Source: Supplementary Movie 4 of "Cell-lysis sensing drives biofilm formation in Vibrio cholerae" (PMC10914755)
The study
The authors ask whether and how Vibrio cholerae adjusts its biofilm lifecycle (surface-attached communities versus free-swimming cells) when bacteria around it are lysed, for example by phage.

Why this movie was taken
To compare lysates from different species. In every panel the living cells are wild-type V. cholerae, grown statically in minimal medium in 96-well plates at 30 °C; only the added lysate, made by mechanically breaking other bacteria, differs. Ten panels, two rows of five. Top, left to right: Ctrl (no lysate), V. anguillarum, V. campbellii, V. natriegens, V. parahaemolyticus. Bottom: V. vulnificus, A. fischeri (Aliivibrio), P. aeruginosa, E. coli, and E. coli speE (a mutant lacking an enzyme needed to make the polyamine spermidine). Brightfield, 10x objective, no stain or fluorescent marker; in this imaging multicellular structures attenuate more light than planktonic cells. Images every 30 min; the printed clock runs from 00:00 to 15:30 hrs in the usable frames. Scale bar 100 µm.

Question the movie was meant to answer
How does the growth of V. cholerae on the surface over time compare between lysates from different species and no lysate?

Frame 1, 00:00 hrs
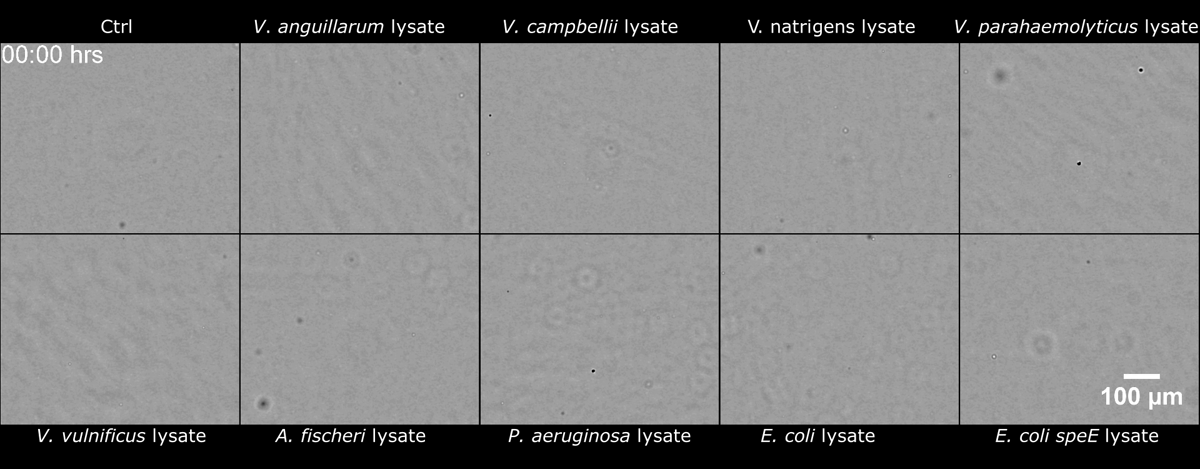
Wild-type V. cholerae here can swim freely or settle and build a biofilm. From other work, swimming cells attach with their flagellum and MSHA pili. When cyclic-di-GMP is high they secrete Vibrio polysaccharide (VPS) and matrix proteins that hold daughter cells together as microcolonies. As density rises or nutrients fall, falling cyclic-di-GMP and quorum sensing through HapR shut matrix production down, and cells disperse.

The experiment asks whether the contents of broken neighbours shift that balance, and whether the source species matters. Polyamines are plausible cues: V. cholerae senses them in the periplasm through NspS and MbaA, which regulates cyclic-di-GMP. Norspermidine, typical of vibrios, favours biofilm, whereas spermidine, made by E. coli and many other bacteria, represses it. The speE lysate, lacking spermidine, tests that contribution. Lysates also carry nutrients, DNA and other molecules, so they could simply change growth.

At time zero, no panel has a biofilm: the fields attenuate light almost evenly, with no clusters. The founder cells are presumably sparse, and single cells are barely resolvable at this magnification. The few isolated specks are probably debris, and they do not follow lysate type. All ten conditions therefore start alike, so dense structures appearing later must have formed during incubation.

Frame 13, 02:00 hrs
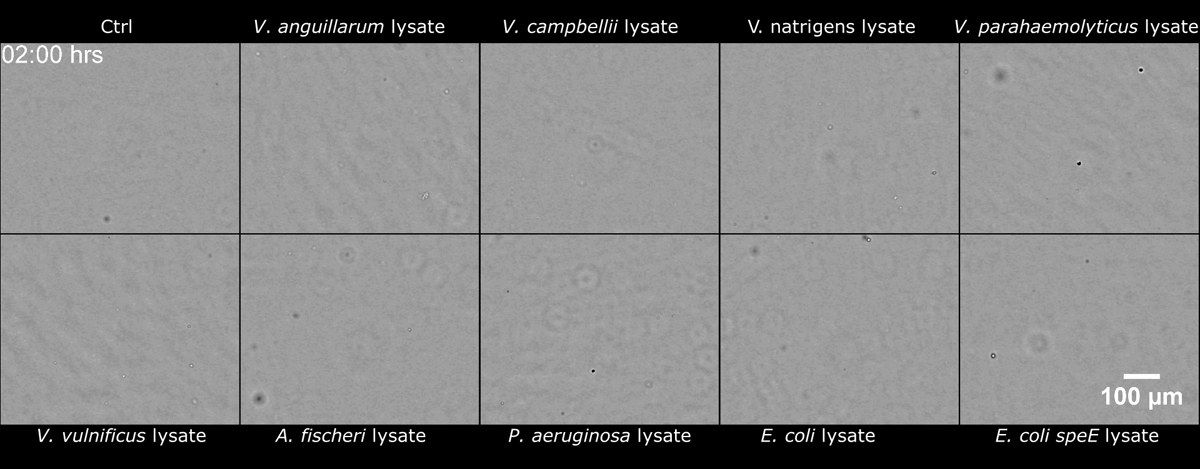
The cells have not built a detectable biofilm in any condition after two hours: every field still attenuates light almost evenly, and the control cannot be told apart from any lysate. Three refractile points with V. vulnificus lysate have sat unchanged since the start and are probably debris. A few others appear there briefly, and a small irregular clump has entered the V. anguillarum field and changes position between time points, so these are afloat. They could be lysate particles or small clumps of cells; none has grown into an attached cluster.

The bacteria are probably in lag phase or their first divisions, adapting to minimal medium while some attach. Any lysate effect on cyclic-di-GMP or matrix genes could already be under way, but it would stay hidden until enough cells and matrix accumulate to attenuate light. The lysates themselves evidently do not form dense aggregates on mixing, which strengthens the case that later structures are made by growing cells.

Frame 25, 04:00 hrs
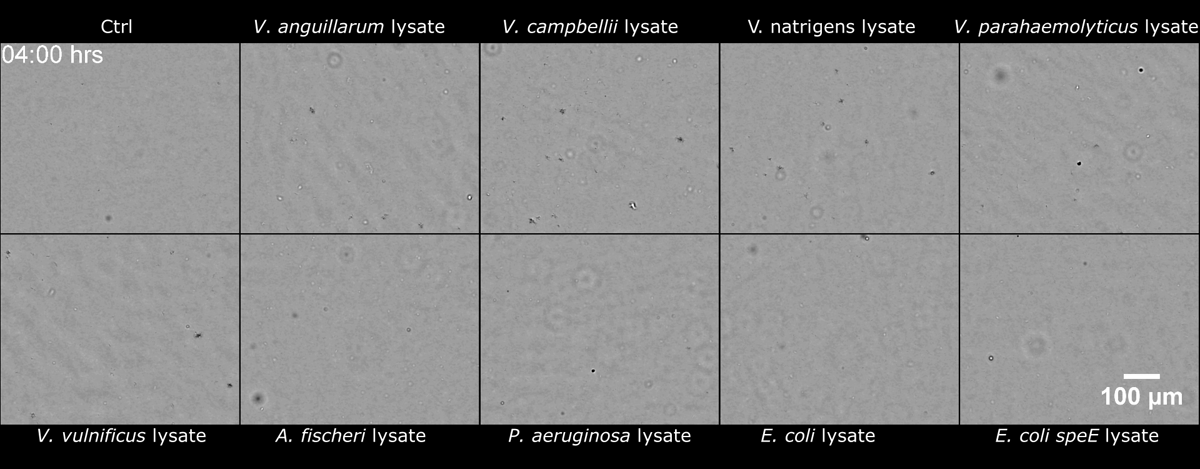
V. cholerae is starting to form multicellular clusters, so far only with lysates from other Vibrio species. With V. campbellii lysate, some specks appear on the surface by 03:00 and stay in place while becoming larger and darker through 04:00, as expected of attached microcolonies growing by division and retaining their daughters. Other clusters arrive ready-made: with V. campbellii, V. anguillarum, V. natriegens and V. vulnificus lysates, clusters 13-23 µm wide stand where nothing was visible 30 min earlier, too fast for division alone. Refractile bodies also come and go between time points, as clumps above the focal plane would. Cells therefore probably aggregate in suspension, then settle and found colonies.

V. parahaemolyticus lysate lags, its darkest specks being old. The control, P. aeruginosa and both E. coli conditions show no clear clusters, and the few specks with A. fischeri lysate are not growing.

Early matrix production or cell-cell adhesion triggered by a Vibrio-enriched cue, perhaps norspermidine, would fit, though faster growth or bridging by lysate material could contribute. The drifting points at 02:00 may have been early floating aggregates.

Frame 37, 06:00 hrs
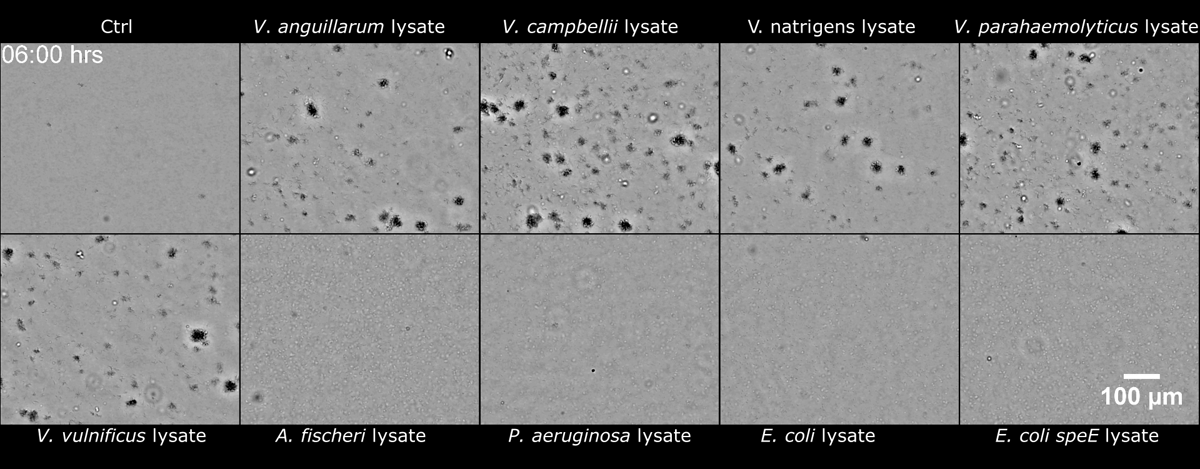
Wild-type V. cholerae now builds many attached microcolonies with all five Vibrio lysates. Clusters hold their positions while widening and darkening, the largest to roughly 30-40 µm, as expected if daughters stay bound in matrix. New clusters keep appearing between them, most densely with V. campbellii lysate, some gradually and some abruptly at 14-30 µm, so aggregates probably still land and seeding overlaps with growth. V. parahaemolyticus lysate, which looked weak at 04:00, was only slower: its clusters multiply from 04:30 onward.

The control is not empty: about five fixed points, absent at the start, have emerged since about 04:00-05:00, none wider than roughly 15 µm, and have grown slowly in place. They are probably rare founders building without lysate. A. fischeri still shows no clusters. Instead, separate fine points appear there from about 05:00 and multiply into a grain, as also with speE lysate, probably dispersed cells becoming numerous. If so, growth alone does not produce clusters, and the Vibrio lysates probably change how cells live.

The speE lysate's failure suggests that lacking spermidine is not enough; a positive Vibrio cue, plausibly norspermidine acting through NspS-MbaA to raise cyclic-di-GMP and matrix production, fits better but is not tested here.

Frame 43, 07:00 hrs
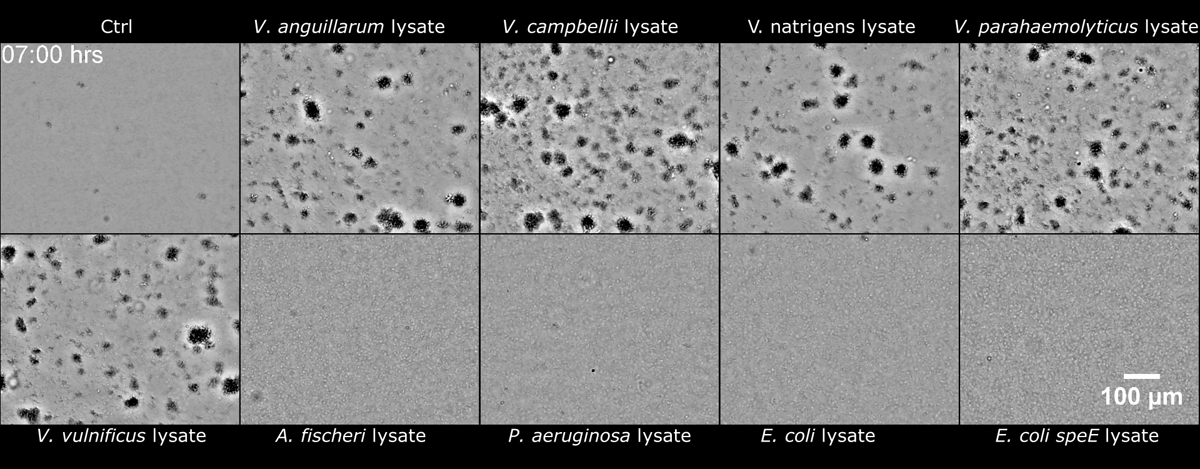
With all five *Vibrio* lysates, *V. cholerae* microcolonies keep expanding where they are anchored, as expected if daughters stay bound in matrix. The same clusters seen at 06:00 are wider and darker, and close neighbours begin to merge, most clearly with *V. anguillarum* lysate. There, a refractile clump also appears against an established cluster by 07:00, possibly a floating aggregate docking. With *V. campbellii* and *V. parahaemolyticus* lysates, many faint patches between the large clusters darken together, probably from later attachment or slower founders reaching detectable size. With *V. natriegens* lysate, such small clusters also increase but stay fewer, so the large colonies dominate the surface.

Without lysate, the few fixed points continue to grow in place, the largest now about 20 µm wide: rare, slow microcolonies in an otherwise smooth field.

The fine grain, already present with *A. fischeri* and *speE* lysates, now also becomes clear with *P. aeruginosa* and *E. coli*, and strengthens with *speE*. If this grain is dispersed cells, non-*Vibrio* lysates probably feed growth without triggering clustering. They are therefore better growth comparisons than the control, and they weaken nutrients alone as the explanation for biofilm.

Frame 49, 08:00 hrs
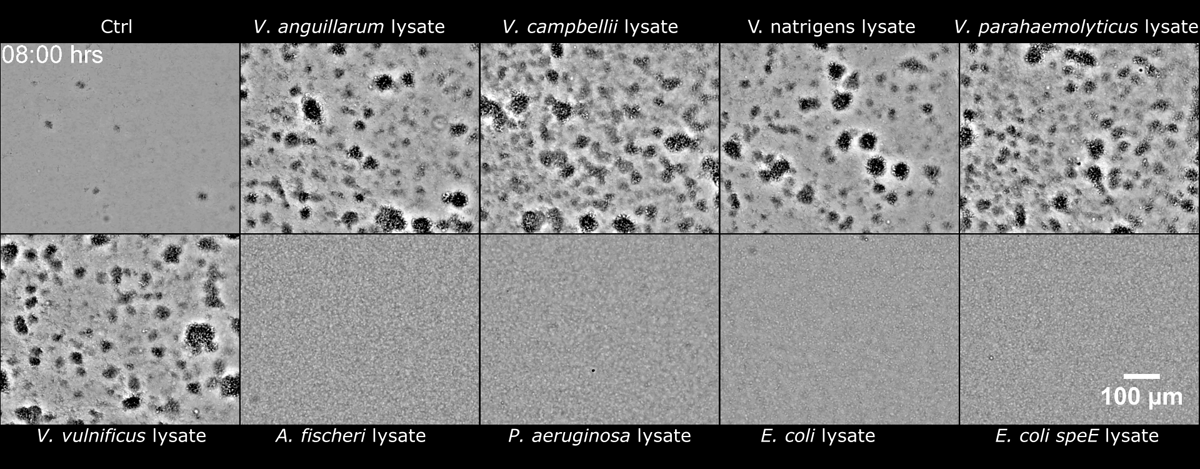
With *Vibrio* lysates, *V. cholerae* is now filling the surface between its older microcolonies, whose combined cover rises in one hour from about 10-20% to 20-30%. Faint patches become distinct clusters in place, most densely with *V. campbellii* and *V. parahaemolyticus* lysates. With *V. natriegens* lysate both processes run together: its large colonies widen by roughly a third, to about 40-50 µm, while many small ones emerge between them. With *V. vulnificus* lysate, the biggest colony spreads from about 60 to 80 µm, partly by fusing with satellites along its edge. Matrix-bound division probably drives most of this, with late founders catching up. Several large interiors turn more speckled, but without shrinking, so this may reflect thickness or focus and is not evidence of dispersal.

The control's rare microcolonies also grow, but cover under 1% of the surface and reach only about 20-25 µm. *Vibrio* lysate would then amplify an existing programme rather than create a new one. The four non-*Vibrio* lysates still show only grain, weakest with *E. coli*, so cell growth there still yields no clusters.

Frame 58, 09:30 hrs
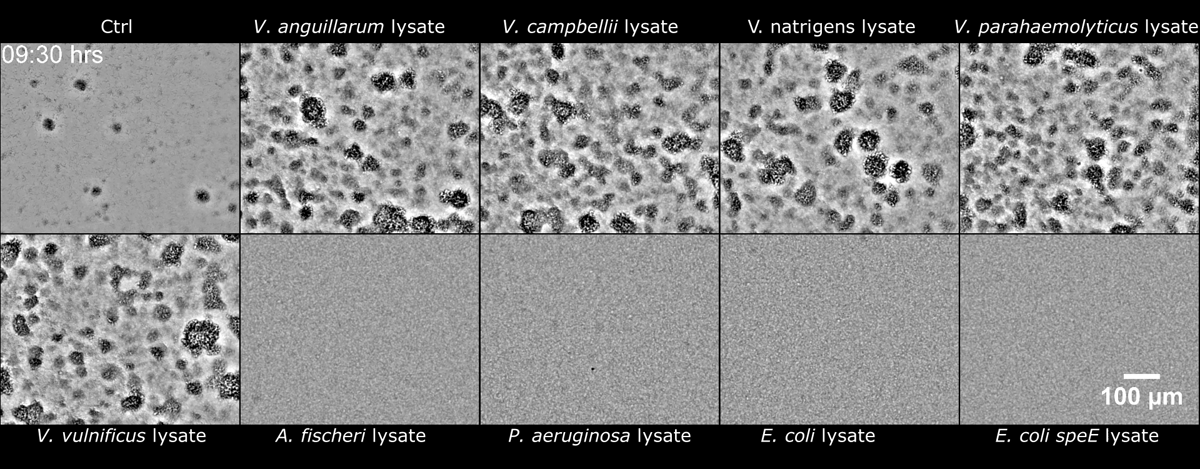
Without lysate, *V. cholerae* is now clearly building biofilm, only late and sparsely. The control's fixed microcolonies have grown steadily into compact dark bodies, the largest roughly 30-35 µm wide, and small new specks appear between them. This supports the idea that *Vibrio* lysate makes an existing programme earlier and denser.

The four non-*Vibrio* lysates still yield no clusters, only grain, which with *E. coli* lysate now matches the others. They therefore allow less biofilm than no lysate at all. Spermidine cannot be the sole reason, because *speE* lysate behaves the same way. One guess is that the added nutrients drive planktonic cells to a density where quorum sensing, through HapR, represses matrix genes; *Vibrio* lysate would have to override this.

With *Vibrio* lysates, large colonies still widen, many by a fifth to a third since 08:00, but more slowly than before, while smaller ones broaden and crowd the gaps; cover levels off near 30%. Space or nutrients may be becoming limiting. Their speckling intensifies, but outlines hold, so cells are not visibly dispersing.

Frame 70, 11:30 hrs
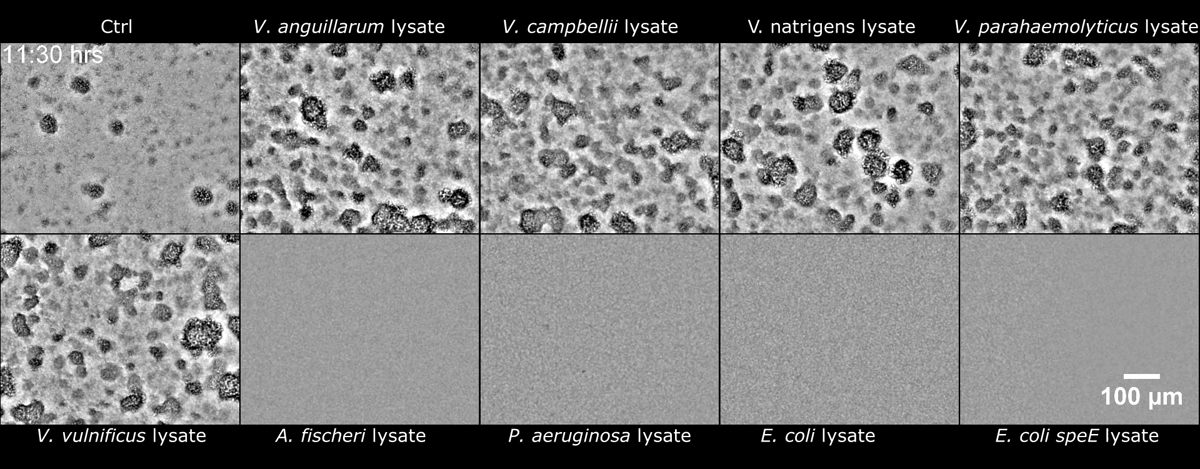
Without lysate, *V. cholerae* is still in its biofilm-building phase, while communities with *Vibrio* lysates have nearly stopped expanding, at just under a third of the surface. The largest control colonies widen in place from about 35 to 50 µm, and dozens of small microcolonies emerge between them, so cover rises from about 2.5% to 10%. Many founders were therefore present there but slow. The large interiors turn speckled as they enlarge, as lysate-grown colonies did earlier, so speckling probably reflects colony size or thickness. By 11:30 a faint grain also appears between them, possibly planktonic cells increasing.

With *V. campbellii* and, more weakly, *V. parahaemolyticus* lysates, colonies begin to pale while keeping their outlines; large *V. natriegens* colonies stay dark. Cells may be starting to leave the paling colonies as nutrients run down, but a haze of suspended cells or focus could also lower contrast, so dispersal is not shown.

Grain fades first with *A. fischeri* and *speE* lysates, where it also emerged first, and persists longer with *P. aeruginosa* and *E. coli*. Those populations may be entering stationary phase or becoming too dense to resolve; no clusters replace it.

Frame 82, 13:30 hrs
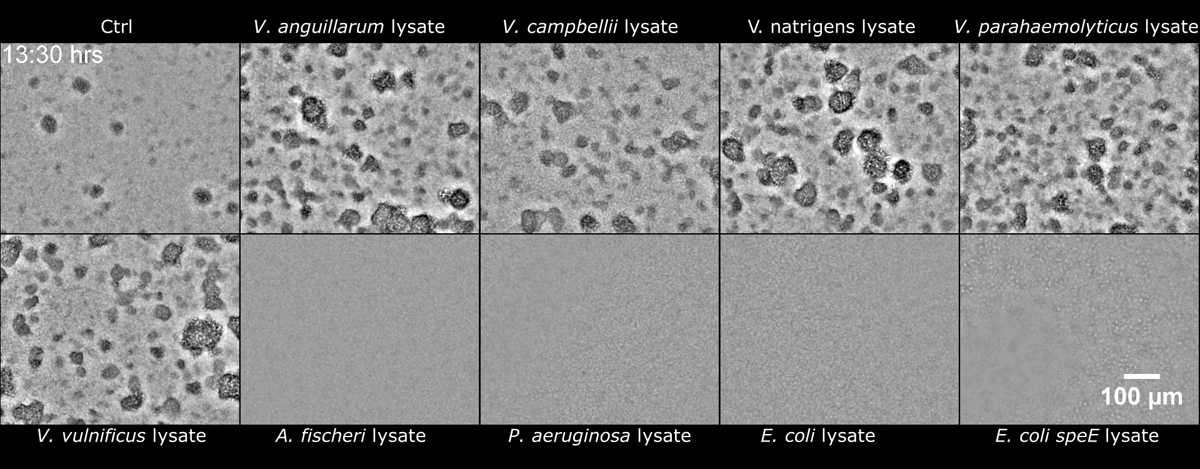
Without lysate, V. cholerae has stopped building and is probably leaving its biofilm. The control's colonies stop widening by about 12:30, then narrow as well as pale, and their cover falls from about 10% to 5%. In other work, untreated biofilms likewise peak and then disperse, a few hours earlier than here (PMC6872173, PMC8079147).

With Vibrio lysates, contrast falls but most outlines hold. With V. campbellii lysate the fall comes mainly in one step between 12:30 and 13:00: small and large colonies lose a similar amount of darkness together, the faintest patches drop from view, and fine grain shows in the gaps. Cells leaving all colonies at once could do this, but so could a dense suspension or film above them blurring the image, so dispersal is not established. V. vulnificus colonies pale more clearly only after 13:00; V. anguillarum, V. natriegens and V. parahaemolyticus communities change less. Starvation and quorum sensing, with falling cyclic-di-GMP and matrix breakdown, are likely triggers of the control's exit, untested here.

Grain with non-Vibrio lysates now shifts in patches, returning strongly with speE around a smooth, well-bounded area, so planktonic cells may be redistributing.

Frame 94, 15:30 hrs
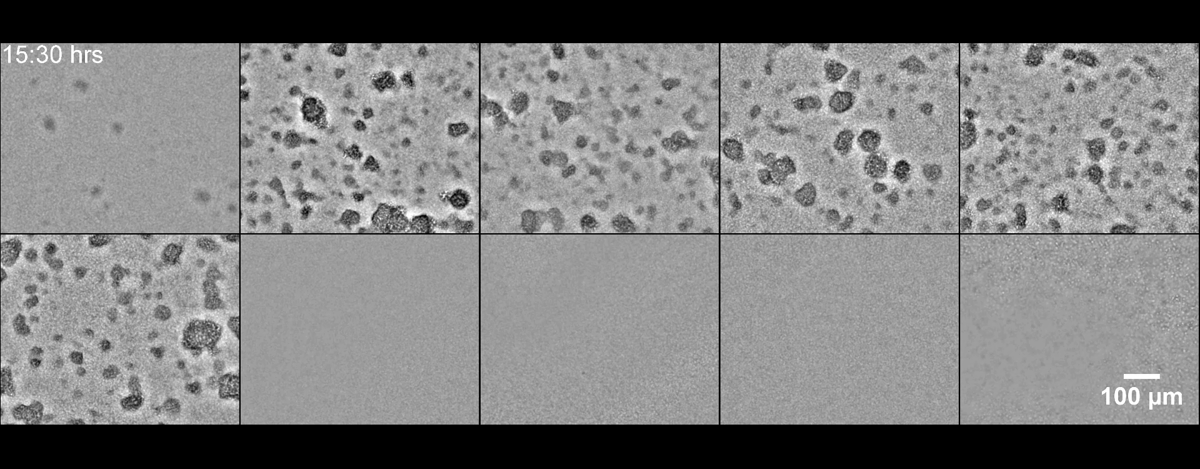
Without lysate, *V. cholerae* has lost nearly all its visible biofilm, probably through dispersal: the control's microcolonies pale and narrow steadily, small ones vanish, and by 15:30 faint remnants of the largest cover little more than 1% of the surface. Turbidity or focus may exaggerate the loss, but its steady course fits cells leaving as matrix production stops.

With *Vibrio* lysates, colonies hold their places and most of their outlines, still covering about 20-24%, so much biofilm outlasts the control's. Their paling is stepwise: *V. anguillarum*, *V. parahaemolyticus* and *V. vulnificus* communities drop by 14:00 and *V. natriegens* by 14:30, small and large colonies together, then change little; *V. campbellii*, already pale, stays level. With *V. anguillarum* lysate, colonies of all sizes darken again at the same sites by 15:30. Regrowth that fast is unlikely, so suspended cells or focus probably account for part of these steps, though some cells may have left.

No clusters ever form with non-*Vibrio* lysates. *Vibrio* lysates thus make biofilm earlier, denser and longer-lasting. In other work, added norspermidine likewise promotes biofilm and blocks dispersal (PMC8079147); the cue here remains unidentified, and lacking spermidine is not sufficient.

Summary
*V. cholerae* attaches, divides and holds daughters in matrix to form microcolonies, then releases them. From other work, cyclic-di-GMP promotes matrix production, and quorum sensing through HapR opposes it. All conditions began without biofilm at 00:00. With *Vibrio* lysates, attached clusters appeared by about 04:00, first clearly with *V. campbellii*, and with all five by 06:00. Many large founders appeared abruptly at about 13-23 µm, so cells probably clump in suspension and settle. Colonies then grew in place, merged and filled gaps by 08:00, widened more slowly, and nearly stopped by 11:30 at just under a third of the surface. Without lysate, about five slow microcolonies were visible by 06:00; they reached about 50 µm by 11:30, when dozens of small ones had joined them and cover was about 10%, then faded to remnants by 15:30, probably by dispersal. Communities with *Vibrio* lysates paled in steps, partly an optical effect, but still covered about 20-24%. With *A. fischeri*, *P. aeruginosa*, *E. coli* and *speE* lysates, only fine grain appeared, probably dispersed cells, and no clusters formed. *Vibrio* lysate thus seems to advance, amplify and prolong an existing biofilm programme.

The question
The movie answers clearly for visible biofilm, but only partly for growth itself, because planktonic cells are not counted. All five *Vibrio* lysates give earlier, denser and longer-lasting surface communities than no lysate; the four others give none, less even than the control. The frame at 04:00 shows the early start, 08:00 the strong separation, 11:30 the control near its peak, and 15:30 persistence with *Vibrio* lysates against near-total loss in the control. Differences among the five *Vibrio* lysates are small and rest on one field each. This movie does not identify the cue; *speE* shows only that lacking spermidine is not sufficient to promote biofilm. Another movie of the study points to norspermidine: *V. cholerae* lysate gives dense, lasting biofilm, whereas *nspC* lysate, from cells lacking the enzyme that makes norspermidine, or wild-type lysate given to an *mbaA* mutant, gives only a few clusters that disappear.

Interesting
*A. fischeri* lysate, from a close relative, acts like the distant species. The cue may follow a metabolite rather than relatedness; norspermidine is the best guess, but its level in these lysates is not shown. Measure lysate polyamines, add norspermidine to *A. fischeri* lysate, and test these *Vibrio* lysates on *nspS* or *mbaA* mutants.

Non-*Vibrio* lysates suppress even the control's modest biofilm, much as *nspC* lysate does in the other movie, so lysate without norspermidine may itself favour planktonic life. Nutrients might speed growth and bring on HapR repression, or an inhibitor other than spermidine might act. I am confident that clusters are absent, but unsure why. Combine growth curves with a matrix-gene reporter, a *hapR* mutant, lysate fractions and mixed lysates.

At 15:30, small colonies persist with *Vibrio* lysates while larger control colonies have nearly vanished, so persistence is not simply a matter of size. The cue may also delay dispersal, as added norspermidine does in other work (PMC8079147); I am moderately sure, given optical fading. Add lysate at 11:30 to control biofilms and follow labelled cells, matrix and cyclic-di-GMP.

